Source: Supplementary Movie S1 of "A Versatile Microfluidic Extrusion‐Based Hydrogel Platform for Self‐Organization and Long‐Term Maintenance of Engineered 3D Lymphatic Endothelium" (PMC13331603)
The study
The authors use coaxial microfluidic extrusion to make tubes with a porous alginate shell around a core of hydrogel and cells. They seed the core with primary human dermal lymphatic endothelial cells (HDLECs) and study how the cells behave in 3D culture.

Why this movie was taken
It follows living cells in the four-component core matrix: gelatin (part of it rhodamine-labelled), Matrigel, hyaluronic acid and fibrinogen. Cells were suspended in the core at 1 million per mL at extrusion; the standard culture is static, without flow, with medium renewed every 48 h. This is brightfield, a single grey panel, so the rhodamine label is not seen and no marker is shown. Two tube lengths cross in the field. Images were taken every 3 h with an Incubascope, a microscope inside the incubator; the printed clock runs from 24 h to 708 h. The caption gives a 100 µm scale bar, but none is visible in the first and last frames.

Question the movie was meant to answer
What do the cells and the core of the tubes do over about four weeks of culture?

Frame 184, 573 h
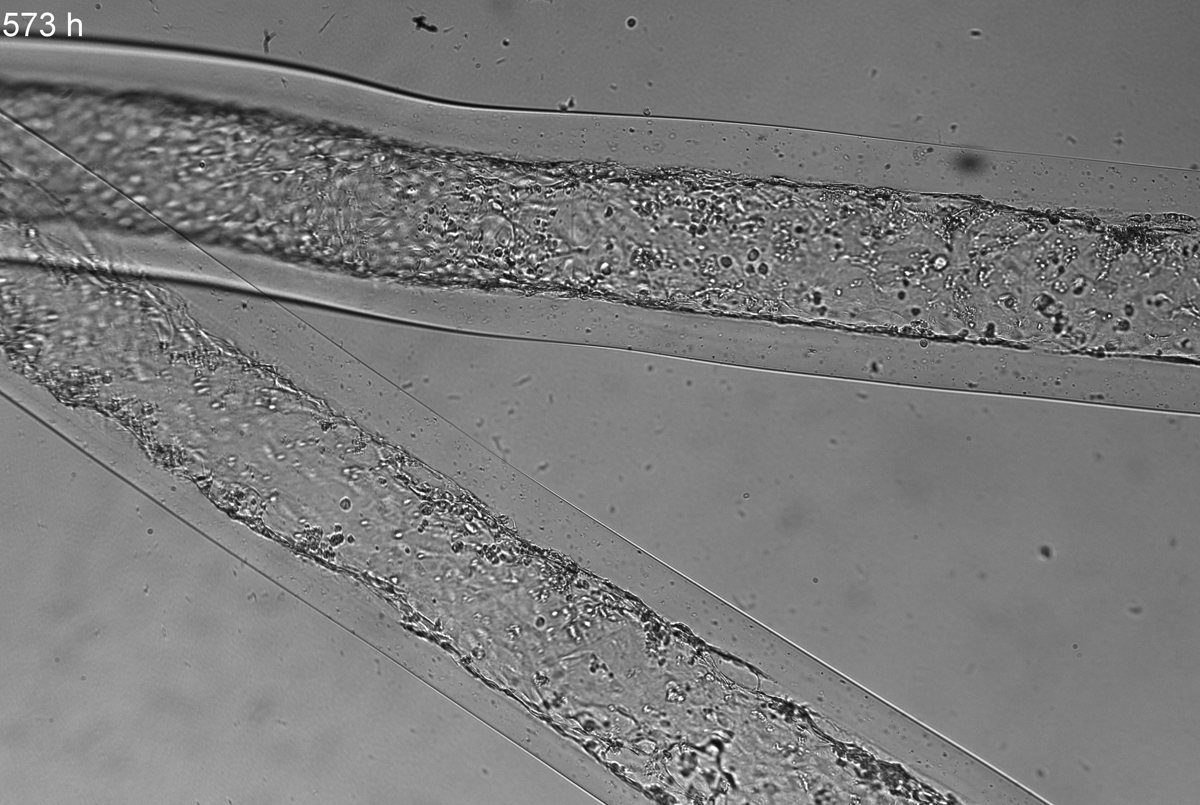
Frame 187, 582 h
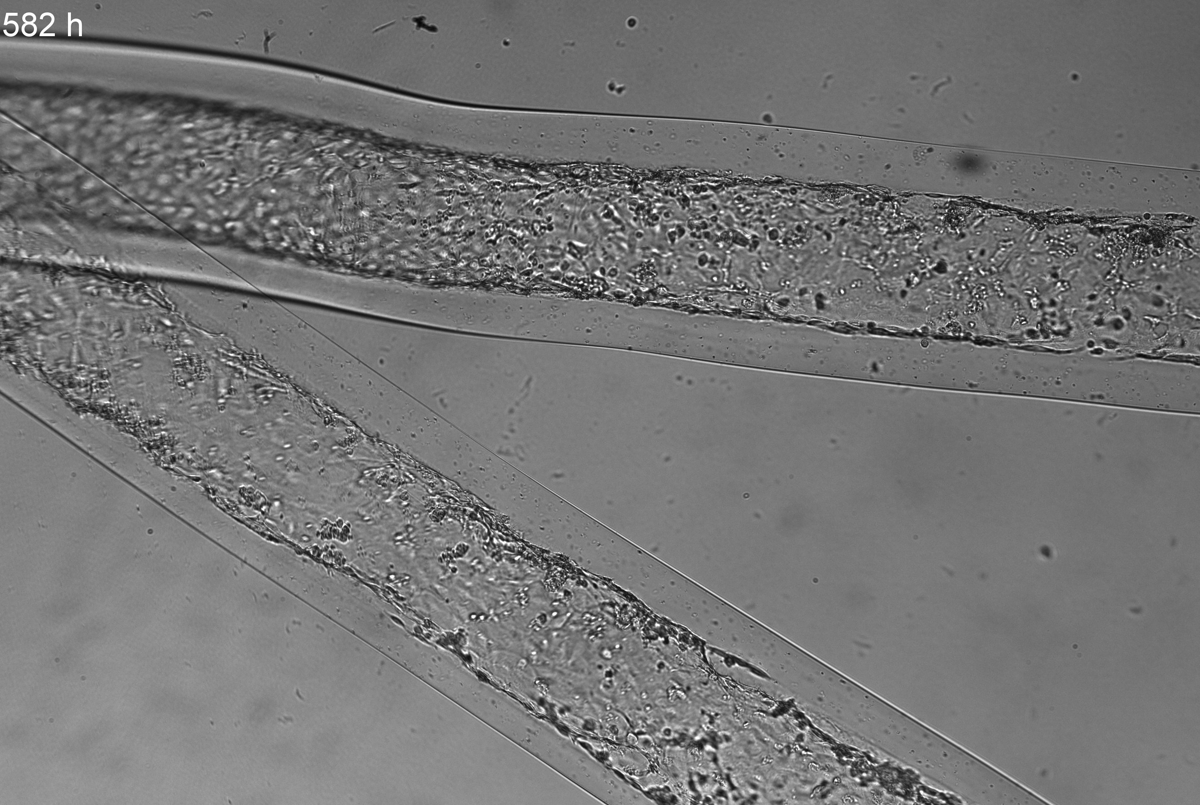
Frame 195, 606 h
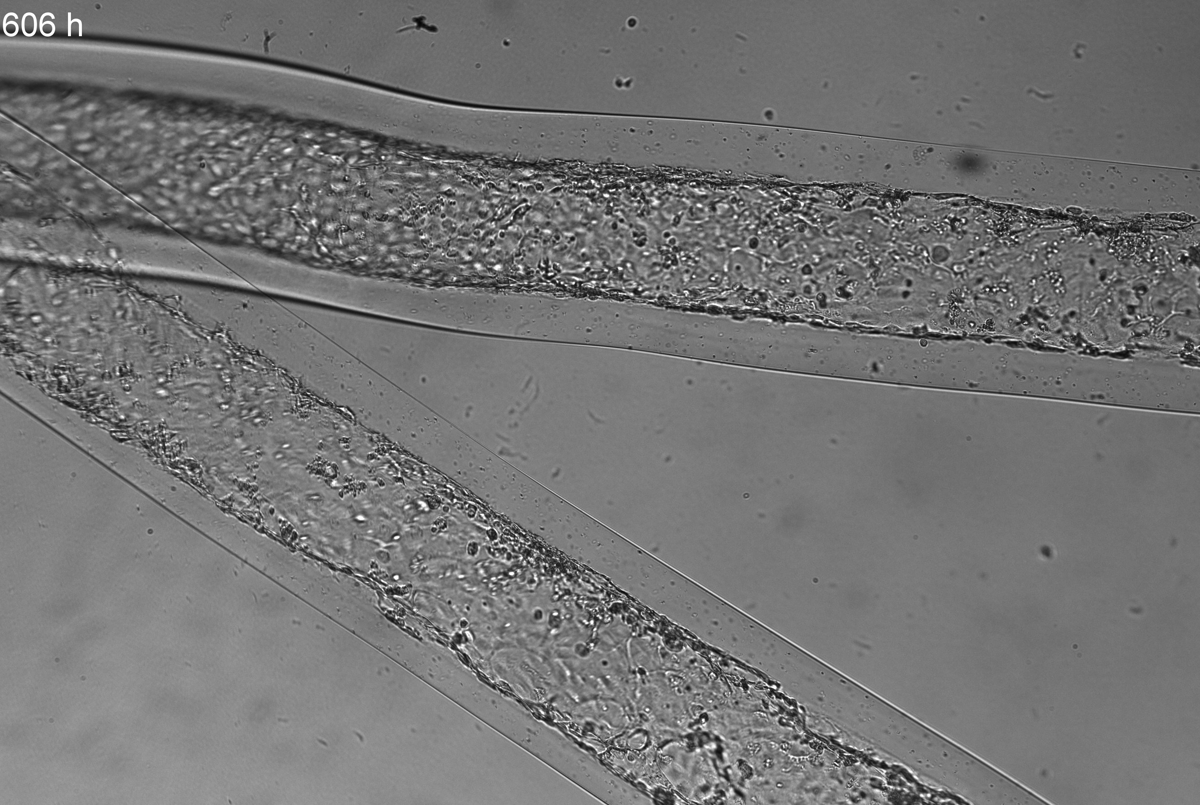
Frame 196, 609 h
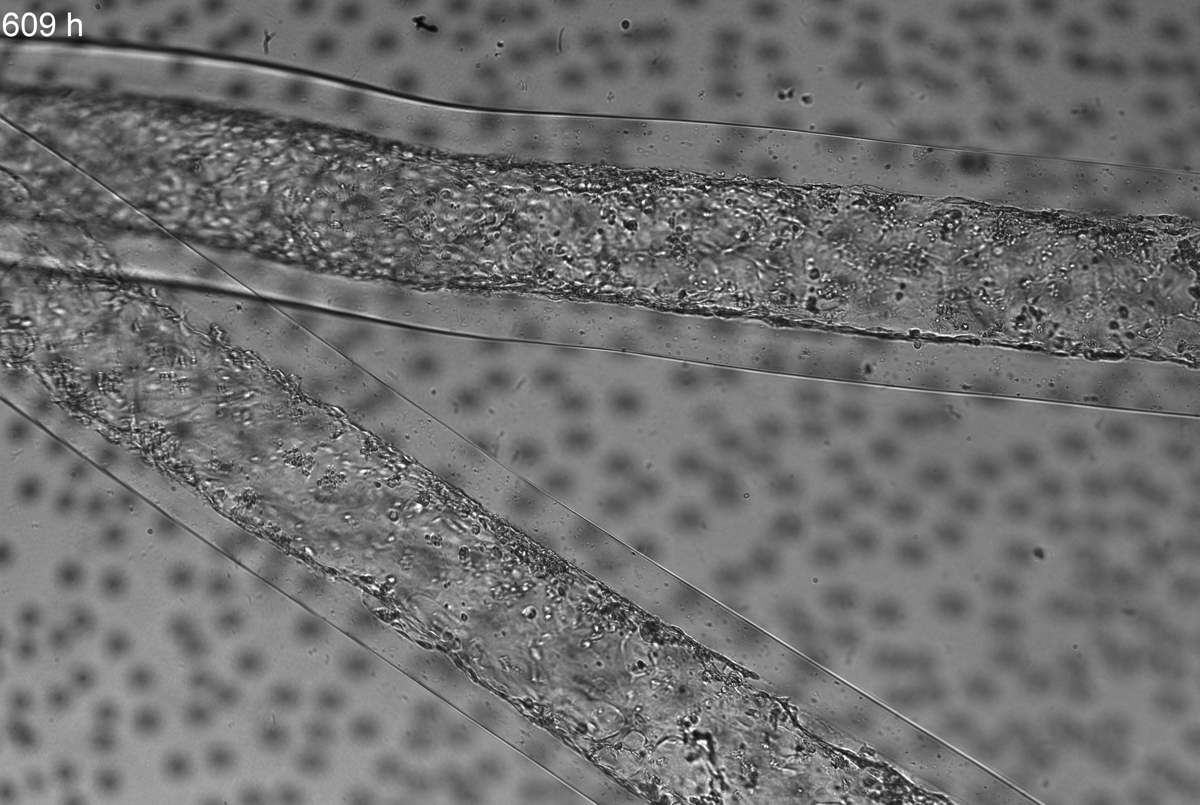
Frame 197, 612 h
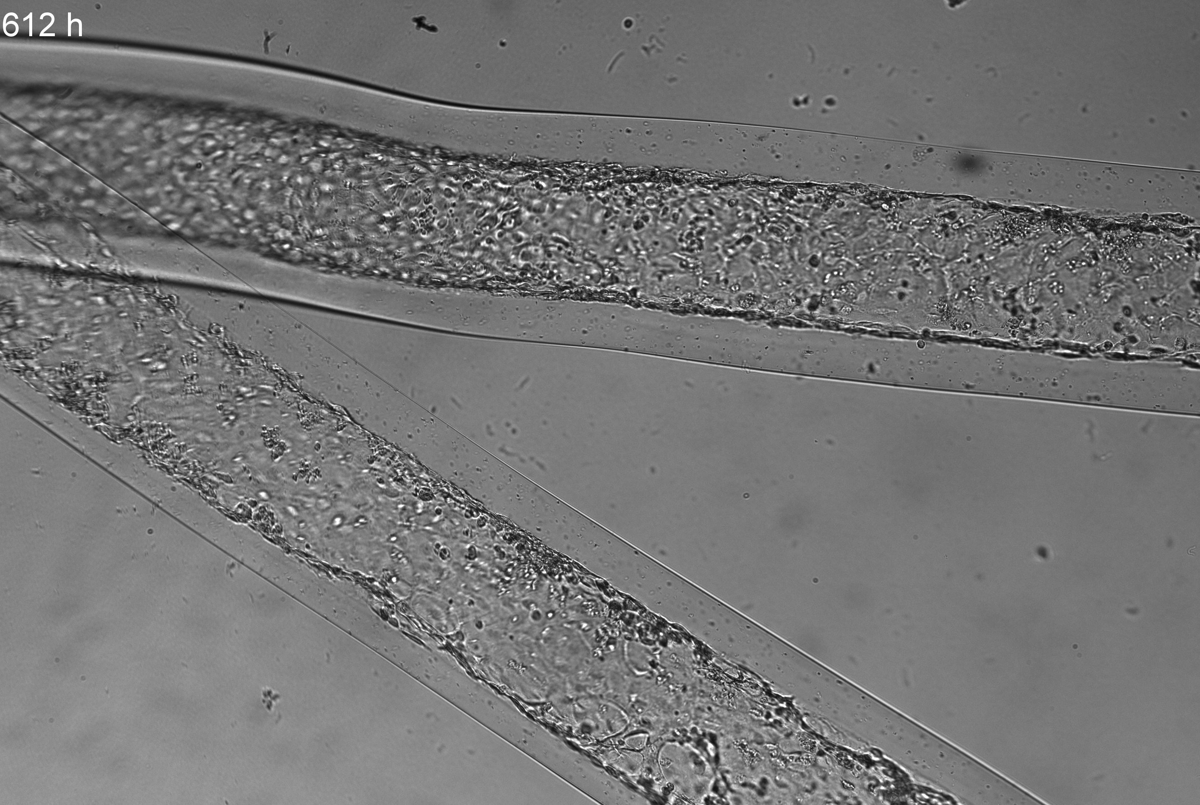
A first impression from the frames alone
A second phase of network formation after three weeks: a branched aggregate opens into cords around rounded patches. Seen: the early open meshwork in this tube is mostly lost by 114 h. From about 573 h a dark branched clump forms far down the tube. It opens into a beaded arc by 612 h, and linked cords bound several rounded smooth patches by 648-708 h, changing shape but staying recognisable. Most earlier interior strands lasted hours to about two days. Inference: endothelial cells may network twice, first in the supplied matrix and again in a degraded or cell-made one, with an aggregate as the seed. The patches could be early lumens, gaps opening in a flat sheet, or thinned gel.

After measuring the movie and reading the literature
Late cell cords ring rounded patches in tube
In the fourth week of culture, cells at one end of one gel tube draw into dark cords around smooth rounded patches, and two of the four patches tested lie over spots where the leftover gelatin signal is weakest.

What cannot be decided comes first: this is one brightfield plane without cell markers, one site on one tube, and the only other movie is a second channel of the same field. Cell identity, lumens, new matrix and cause are untested.

What is seen is real structure. In the last week the far end of the oblique tube, previously a carpet of cells with dark beads, gains dark cords that enclose smooth rounded patches. They last days while the background stays steady. A clump becomes ring-like at 576-594 h and a beaded arc by 612 h.

The claim of a distinct second phase seeded by that clump is weaker. The clump is present by about 495-516 h, a rim by about 540 h, and a rimmed patch already at 405 h. Other rims form away from it, and a second strand appears further up the same tube after about 645 h. Pixel persistence is no higher than mid-tube.

The rhodamine-gelatin channel gives a partial clue. At 666-708 h, 2 of 4 patches outlined in brightfield sit over gelatin dips deeper than all 90 shifted placements; the other two do not stand out. One dip grows from about 1,040 px at 483 h to 3,200 px at 681 h, though it was larger and diffuse at 393 h and is only about one grey level deep. Dark ridges lie just outside its edge late on, above all 300 placements, but the same score was high at 366-453 h or earlier and absent between. At 465-510 h no dip passed 5%, so gelatin loss is not shown to come first. Across the region, cords do not follow gelatin.

My reading, at about 50%, is local rearrangement of the wall layer while the gelatin lining is being lost, with cells and debris gathering around smooth areas. Blisters or small lumens, renewed network formation and debris on an intact sheet all remain possible.

The paper reports gelatin loss with a faint residual lining and a stable continuous layer at days 14-30. Its cell-free day-14 tube has a gelatin void too, so a void need not be made by cells. I found no account of late cords or their relation to gelatin. The nearest paper opened shows endothelium forming networks instead of sheets on damaged collagen. What is left as new is a late live example in a lymphatic tube. Confocal stacks with CD31, laminin and gelatin at days 20, 24 and 29, in several tubes with and without MMP inhibition, would decide it.

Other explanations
1. Second network phase seeded by the aggregate in degraded or cell-made matrix (first reader), about 15%. For: clump-to-arc sequence, linked cords. Against: precursors at 405-540 h, rims away from the clump, no greater persistence; new matrix untested.
2. Blisters or secondary lumens, about 18%. For: convex smooth outlines with thin rims; a fluid pocket would also be gelatin-poor under 2 of 4 patches. Against: no depth or tracer; not excluded.
3. Debris and rounded cells outlining an intact monolayer, about 15%. For: beaded arcs, many dark bodies; the paper's confocal images show a continuous layer and about 7% dead cells at day 30. Against: continuous arcs and branching joins.
4. Focus or drift artefact, about 2%. Against: sharp shell, steady background, outlines lasting days.
For the gelatin dips alone: labelled gelatin taken up by cells in the cords, or 8-bit steps on an uneven background, could draw them; not excluded.

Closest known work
Nearest opened: PMC2391116. Endothelial cells form a monolayer on intact collagen and a branched network on MMP-1-damaged collagen. Same: monolayer versus network linked to matrix damage. Differs: rat line, pre-degraded collagen, cells plated afterwards, MMP-9 without effect. Left as new: a live week-four example in a lymphatic tube, with gelatin dips under 2 of 4 patches; cause untested.
PMC5394507 (opened): lymphatic networks in fibrin with stromal cells over 4 weeks; no late sheet-to-cord change in the passages read.
PMC12516055 (opened): dermal lymphatic networks in gelatin to 14 days; no week-four stage.
PMC10721650: abstract opening only, matrix plasticity and endothelial outgrowth.
PMC13331603: source, opened.

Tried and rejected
Gelatin holes under all patches: rejected, 2 of 4. Holes clearly before cords: not shown (A 6%, C 34% at 465-510 h). Cords follow residual gelatin generally: null. Late network more persistent than controls: no. Thin-band rim test (±4 px): mixed, 1.1% at 202-214 but 64.6% of controls exceeded it at 214-229, and 1.1% already at 130-145; the wider band was chosen after seeing that profile and is exploratory. Stable rhodamine pattern as proof of a fixed film: weakened, 0.58 at 96 h inside but 0.72 outside the tube. Duplicate frames: none.

